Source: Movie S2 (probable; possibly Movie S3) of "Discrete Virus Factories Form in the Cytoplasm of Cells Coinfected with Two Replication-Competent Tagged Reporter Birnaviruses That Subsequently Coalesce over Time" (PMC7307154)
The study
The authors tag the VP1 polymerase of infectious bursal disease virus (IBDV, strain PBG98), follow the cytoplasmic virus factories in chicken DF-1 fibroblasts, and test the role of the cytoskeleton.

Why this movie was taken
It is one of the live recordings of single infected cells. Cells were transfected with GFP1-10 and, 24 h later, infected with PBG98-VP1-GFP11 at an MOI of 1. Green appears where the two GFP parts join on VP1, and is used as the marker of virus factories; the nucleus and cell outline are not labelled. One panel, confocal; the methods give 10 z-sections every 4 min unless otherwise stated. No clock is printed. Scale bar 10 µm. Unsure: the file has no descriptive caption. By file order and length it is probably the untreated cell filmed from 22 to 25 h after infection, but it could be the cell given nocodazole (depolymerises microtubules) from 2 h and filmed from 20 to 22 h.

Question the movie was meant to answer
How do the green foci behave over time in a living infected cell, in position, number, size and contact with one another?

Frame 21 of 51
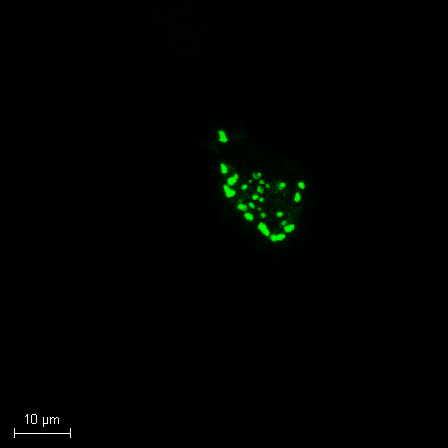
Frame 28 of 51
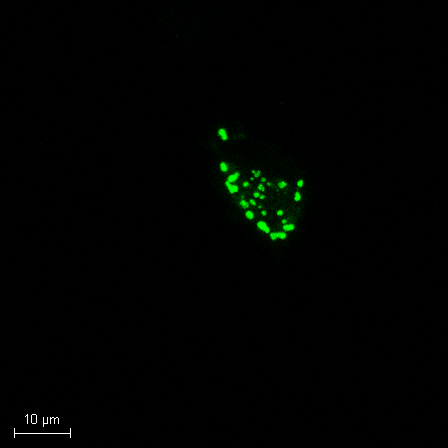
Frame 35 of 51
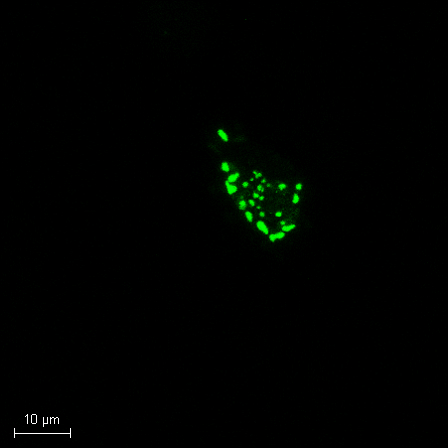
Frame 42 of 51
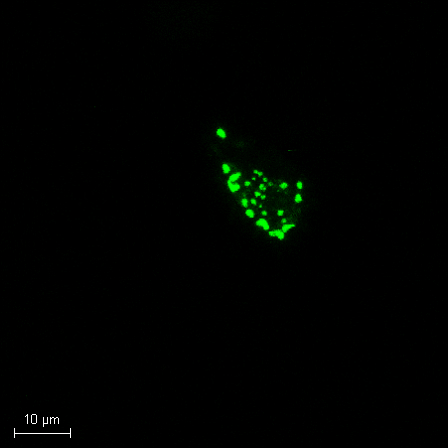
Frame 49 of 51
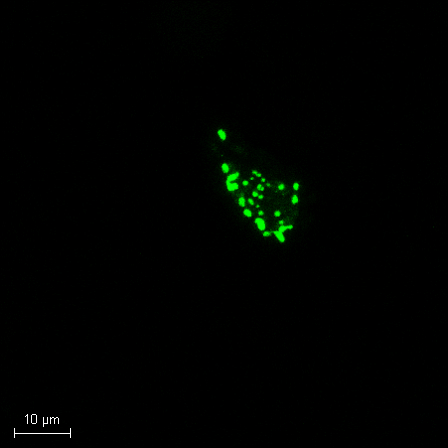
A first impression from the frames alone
Two touching factories form a lasting C without rounding up. Seen: the pair joins by a neck at frames 18 to 19, separates by 21 to 22, touches again from about 26 to 28, and from about frame 39 looks continuous along the outer side while an inner cleft stays open to the end. At an assumed 4 min per frame the C lasts about 48 min. Established: two micron-sized droplets of low viscosity that truly coalesce should round up within seconds to minutes. Inference: the join may be adhesion without mixing, very slow relaxation, or wetting of a shared surface with something occupying the cleft.

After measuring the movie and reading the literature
Late virus factories touch but stay C-shaped
In one infected chicken cell, two virus factories touched, parted and met again, then stayed a cleft C for about 80 minutes, whereas two pairs of smaller factories in another cell filmed earlier in infection merged and became round in about half an hour.

Two large factories on the left margin of one untreated cell touch, part and meet again without becoming round. Whether they ever become one body is untested: there is no bleaching, no z information and no second label, and the one available test went against a rigid join. Over frames 25-51 the arms' movements correlate only weakly (0.18 and 0.32).

The cell is that of Fig 5B and Movie S2; the figure's stamps imply about 3 min per frame. Neck brightness is 0.64 of peak in frames 1-17, 0.86 at 18-19, 0.38 at 22-23 and 0.88 in 36-51. The pair was therefore touching or unresolved from the start, not first joined at 18. The last join runs about 80 min. The cleft stays visible; solidity rises only from 0.78 to 0.85 at constant area.

Neither of the 2 lasting joins in this cell rounded: the second, on the lower margin, keeps a solidity of 0.50-0.77 over frames 40-51. In the one 16-18 h cell, 2 of 2 tracked mergers rounded in roughly 20-35 min, so the measurement finds rounding where it occurs. Those bodies are about half the area of the C. Shape differs too: 6 of 13 tracked factories here are elongated beyond 1.5, against 0 of 7 in the earlier cell, with the same direction at two other cut-offs.

Time after infection is not enough to explain this. In the 20-22 h cytochalasin cell only 1 of 9 tracks is elongated, although one non-round joined body persists there, and Fig 6A shows mainly round factories at 20 h. Fig 3B-C shows factories curved along nucleus and cell edge at 24 h. Here, 26 of 34 elongated detections lie near the margin's tangent, though the outline came from the green signal itself. Confinement is thus somewhat likelier than stiffening; adhesion without mixing, or bodies side by side below resolution, remains open.

Rotavirus factories lose roundness and recover more slowly late. For this virus, fast recovery was measured only at 16 h. Avian reovirus shows restriction without loss of liquidity. The source paper counts transient fusions and shows curved factories, but plots neither shape nor rounding.

What is left is a small lead: one pair, one cell, and a two-cell contrast. Half-bleaching touching pairs at 16 and 24 h in z-stacks, with a membrane marker, would decide it.

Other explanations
1. Confinement or wetting along cell margin or nucleus (about 0.40). For: 26 of 34 elongated detections (6 frames) lie within 30 degrees of the margin tangent, median 9.5; at 24 hpi Fig 3B and 3C factories curve along the nucleus and cell edge. Against: outline drawn from the green signal, so partly circular; an elongated body persists with actin inhibited.
2. Late stiffening of the material (about 0.22). For: earlier versus later contrast; rotavirus precedent. Against: 87% recovery after bleaching in IBDV factories, tested only at 16 hpi; mostly round factories in one drug-treated 20-22 hpi cell and in Fig 6A.
3. Adhesion without mixing, with or without an object in the cleft (about 0.20). For: parts at 22-23 after a neck of 0.86; arm movements weakly correlated. Against: final neck near 0.9. No marker for an object.
4. Two bodies at different depths or unresolved side by side (about 0.18). For: no z data; low co-motion; neck near the resolution limit. Against: area joined (199 px) is about that when apart (196, 206 px), so little overlap in projection. My earlier statement that the arms turn together was not measured and is withdrawn.
5. Saturation or display as the whole cause: rejected.

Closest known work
Nearest: PMC8561643 (passages opened). Same: dsRNA virus factories spherical and fusing early, less spherical with slower recovery late. Differs: rotavirus, population sphericity. New here: only one birnavirus pair followed for about 80 min without rounding, plus a shape contrast between two cells.
PMC8941928 (passages opened): same lab, virus and tag; FRAP and hexanediol at 16 hpi only; authors did not compare times and suggest fluidity is not lost as in rotavirus.
PMC13713037 (passages opened): avian reovirus factories stay liquid late but are restricted by surrounding virus arrays.
PMC10218678 (passages opened): birnavirus review; fusion, fission, FRAP; no late shape in passages read.
PMC12893007 (passages opened): solidity and FRAP of puncta with and without VP3 C-terminus; fusion seen.
PMC3479128 (passages opened): rotavirus viroplasms take 4-8 h from first appearance to merger.
PMC8924231, PMC12636018 (abstract openings only): aged condensates, and particle-filled drops that merge without regaining a sphere.

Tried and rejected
Arms as one rigid body: not supported, step correlation 0.18 and 0.32. Late time alone as predictor of non-round shape: weakened, 1 of 9 tracks in the cytochalasin cell. Brightening or saturation: insufficient. Nocodazole cell as shape control: noisy, and its 3 of 8 elongated tracks fall to 0 of 3 at a higher cut-off. First join at 18-19: rejected, necked from frame 1. Detection-level shape percentages (49% versus 12%) replaced by track counts because repeated frames are not independent. First crop of the S1 mergers missed them, redone. Searches for late birnavirus hardening found no report, in titles and abstracts of open papers only.

